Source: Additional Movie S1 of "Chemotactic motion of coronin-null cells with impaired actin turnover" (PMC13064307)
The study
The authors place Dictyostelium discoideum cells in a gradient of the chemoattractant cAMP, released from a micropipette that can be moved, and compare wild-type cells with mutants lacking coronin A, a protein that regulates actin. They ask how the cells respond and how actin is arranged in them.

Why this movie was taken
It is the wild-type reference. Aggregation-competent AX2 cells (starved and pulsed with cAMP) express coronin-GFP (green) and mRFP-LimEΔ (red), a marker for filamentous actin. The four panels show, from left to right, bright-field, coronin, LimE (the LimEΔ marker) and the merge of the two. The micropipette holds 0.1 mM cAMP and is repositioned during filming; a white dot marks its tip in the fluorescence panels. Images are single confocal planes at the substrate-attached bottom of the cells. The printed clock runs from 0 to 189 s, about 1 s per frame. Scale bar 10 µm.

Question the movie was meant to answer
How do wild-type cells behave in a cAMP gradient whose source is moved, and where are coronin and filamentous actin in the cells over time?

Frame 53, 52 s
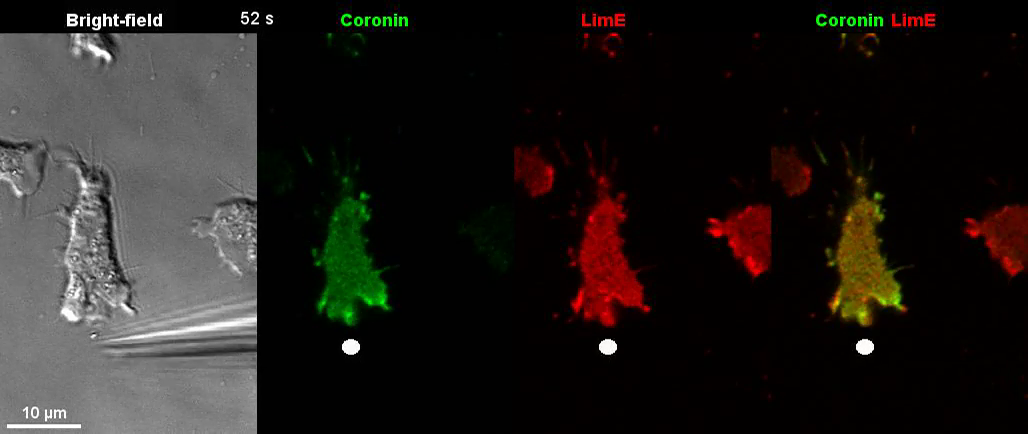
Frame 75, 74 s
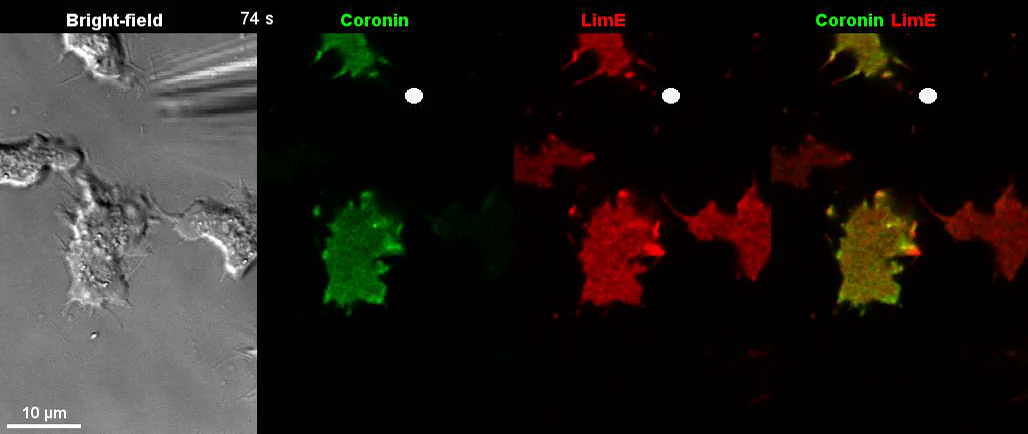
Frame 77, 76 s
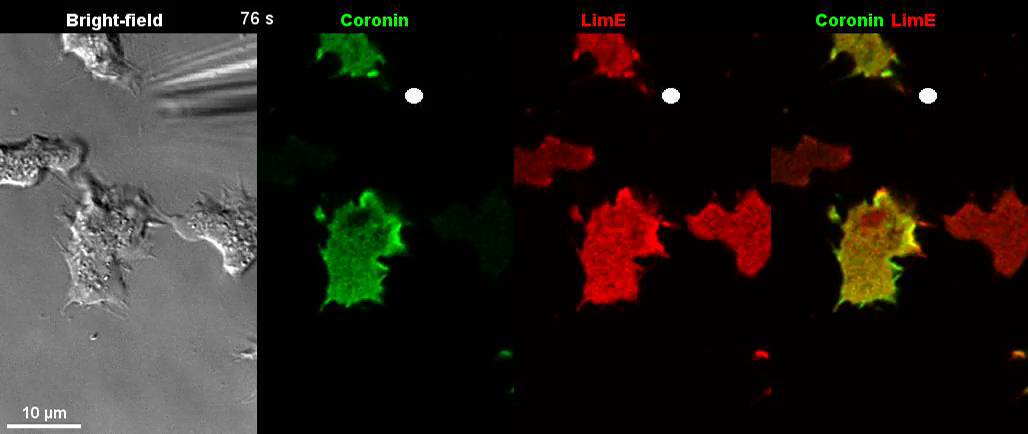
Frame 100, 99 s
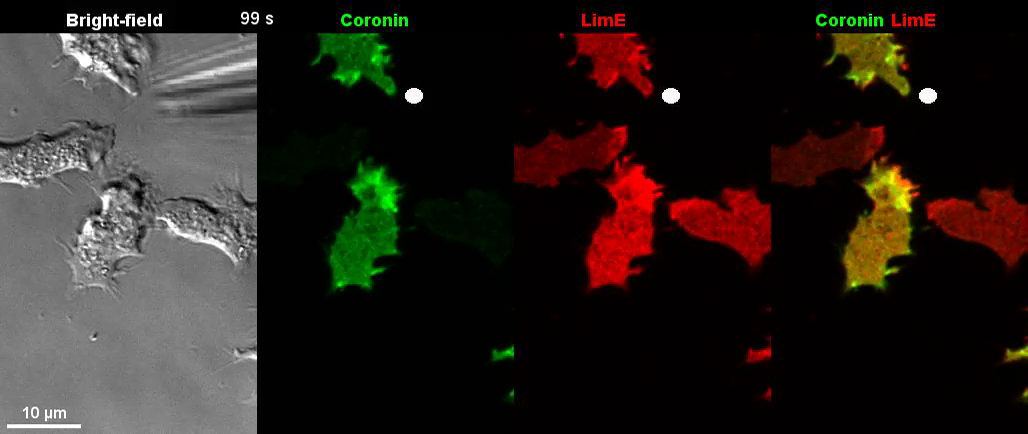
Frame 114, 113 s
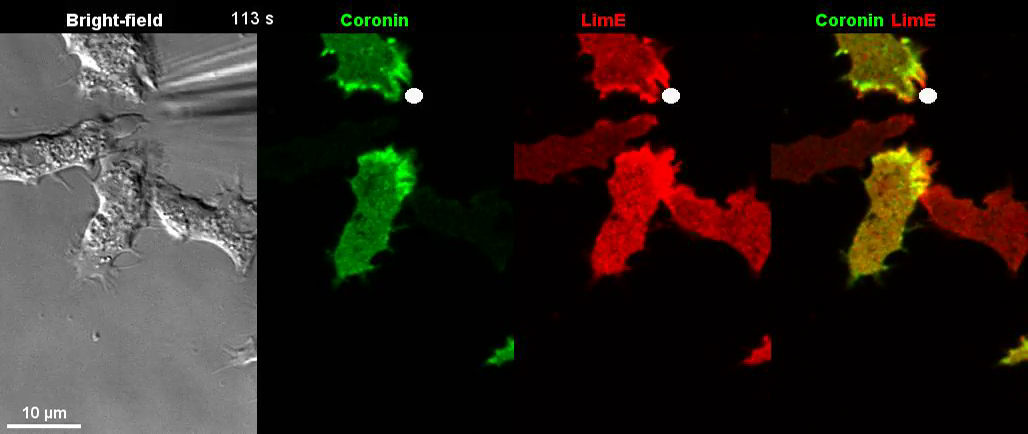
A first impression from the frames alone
Reversal time may depend on how much old front remains to dismantle. Seen: after the first move (53-62 s) the cell still carries an active front. It loses LimEΔ by about 58 s, tries a flank protrusion that fails, and has a dominant new front only by about 99 s. By the second move (123-125 s) the front has already faded. The cell goes through a small-footprint state and launches a dominant pseudopod by 142-146 s from the end that led originally. Inference: clearing the old front, or competition between candidate sites, may be the slow step. Alternatively the original end may be primed, since it kept coronin-bearing spikes and spots while it was the rear. The two moves also differ in geometry and source distance, and this is one cell.

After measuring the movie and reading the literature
Old cell front clears early, not limiting
When an attractant source was moved, two neighbouring amoebae that still had a strong actin front lost it within about ten seconds but needed some 35 seconds more to build a dominant new one, so taking down visible front actin was probably not the slow step, and why they took longer than a third, weak-front reversal is untested.

The decisive tests, matched reversals of isolated cells with and without a front, cannot be made from this movie; everything below is three events in two cells.

The first reader saw one wild-type cell reverse twice and suggested that the first reversal was slow because an old front had to be dismantled. The timing largely holds. With a strong front, the central cell lost old LimEΔ at 57-63 s and had a dominant front at ~94-100 s, ~40 s after the source arrived. At the second move its front was weak, though not gone: a coronin rim lasted to ~129 s. A dominant pseudopod followed in ~17-21 s.

The top cell adds an event that the reader did not use. It had a strong front at 124 s and took ~43-48 s. So the correlation stands: strong front, long delay in 2 of 2; weak front, short delay in 1 of 1. That favours the reader's observation, but not the proposed cause. In both strong-front events visible LimEΔ had largely left the old front more than 30 s before the new one dominated. Clearing actin is early; something else is slow.

What that is remains untested. In the central cell, a large patch appeared within 8-10 s on the flank that the pipette had swept past, was touched by a neighbour, and faded. I infer that this misplaced protrusion cost time, but the top cell shows no equivalent. Its first patch was also late (~24 s), so a prompt first response despite an old front holds in only 1 of 2. Also against me, the second-move front began only after the residual rim vanished, and LimEΔ is not a readout of front signalling or adhesion. Source distance, contact with neighbours and polarity history differ among all three events.

In coronin-null cells, lobes appear while an old front remains in two movies, and Fig. 4's legend says old fronts are still attached as cells begin to reorient. This is a qualitative check only.

Figs 1, 2, 4 and S1 were viewed; none plots reversal timing, and Fig. 1 omits the failed protrusion. The paper describes competing protrusions in mutants. In neutrophils, reversal precedes full loss of the old front and depends mainly on the rear; in Dictyostelium, a ~2 min polarity memory and early F-actin loss in failing pseudopods are published. Those leave little new: timings from two cells, suggestive at most.

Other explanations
1. Clearing the visible old actin front is the slow step (about 10%). For: 2 of 2 strong-front events slow, 1 of 1 weak-front fast; second-move onset follows loss of the residual rim. Against: over 30 s between clearance and dominance in 2 of 2; coronin-null lobes coexist with an old front. A version in which signalling or adhesion must be cleared (about 15%) stays open.

2. Direction memory or refractory rear (about 35%, overlapping). Central cell had been polarised south for at least 53 s before move one, but had led north only ~25-30 s before move two. Fits published ~2 min polarity memory and neutrophil rear refractoriness. Untested.

3. Original end primed by coronin-bearing spikes (about 15%). For: LimEΔ patches at ~131-139 s arise among them. Against: the tail had coronin fibres and spots before move one, yet the first large patch was on the flank; the top cell was ringed by coronin spikes for ~30 s without a front.

4. Source distance (about 15%). For: top cell farther (~44 µm) and slow. Against: central cell was faster at 27 µm than at 21-24 µm. cAMP was not measured.

5. Neighbour contact (about 25% contributory). North front wedged between two cells at 104-125 s; top cell had a neighbour on its source side.

6. Display or focus artefact (<5% for the order). Ratios and bright field agree; dorsal activity shifts the first dominance somewhat earlier.

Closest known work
Nearest opened: PMC8595366 (passages). HL60 neutrophils, 78 reversing cells: rear Cdc42 rises almost at once, the old-front decrease starts more slowly, direction flips at 27 s, before the ends cross at 51 s; rear sensitivity is the main determinant. Same question; argues against front clearance as a general limit. Differs in cell, channel confinement, optogenetics.

PMC7877599 (opened, passages): Dictyostelium ~20 s memory of pseudopod position and ~2 min memory of polarity axis with rear suppression; in 10 of 10 pseudopods later retracted, F-actin declines ~3 s before extension stops. Covers the early LimEΔ loss and the history rival; not a pipette reversal.

PMC13064307 (source, opened): protrusion competition in coronin-null cells, without timing.

PMC10553818, PMC3096608 (abstracts only): front negative feedback; biased self-generated pseudopods.

What is left as new: only the timing, in 2 wild-type cells, of LimEΔ loss against new-front dominance. Searches returned no direct Dictyostelium reversal study; older non-open work may exist.

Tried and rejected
Absolute LimEΔ brightness: rejected (ratio bleach correction; dim frame at 75 s). Single threshold: replaced by three. Footprint-direction flip as latency (within 0-6 s of both arrivals): mixes retraction with protrusion, so given no weight. Segmentation merges top and central cells at ~177 s; analysis stops at 172 s. Right cell as replicate: already had bright western LimEΔ before the move and made no full reversal. 'First response is no slower with a front' as a general statement: dropped after the top cell. 'Failed flank protrusion explains slow reversals' as a general statement: dropped, 1 of 2. Coronin-null movies as quantitative controls: rejected (sampling, geometry, no wild-type match).

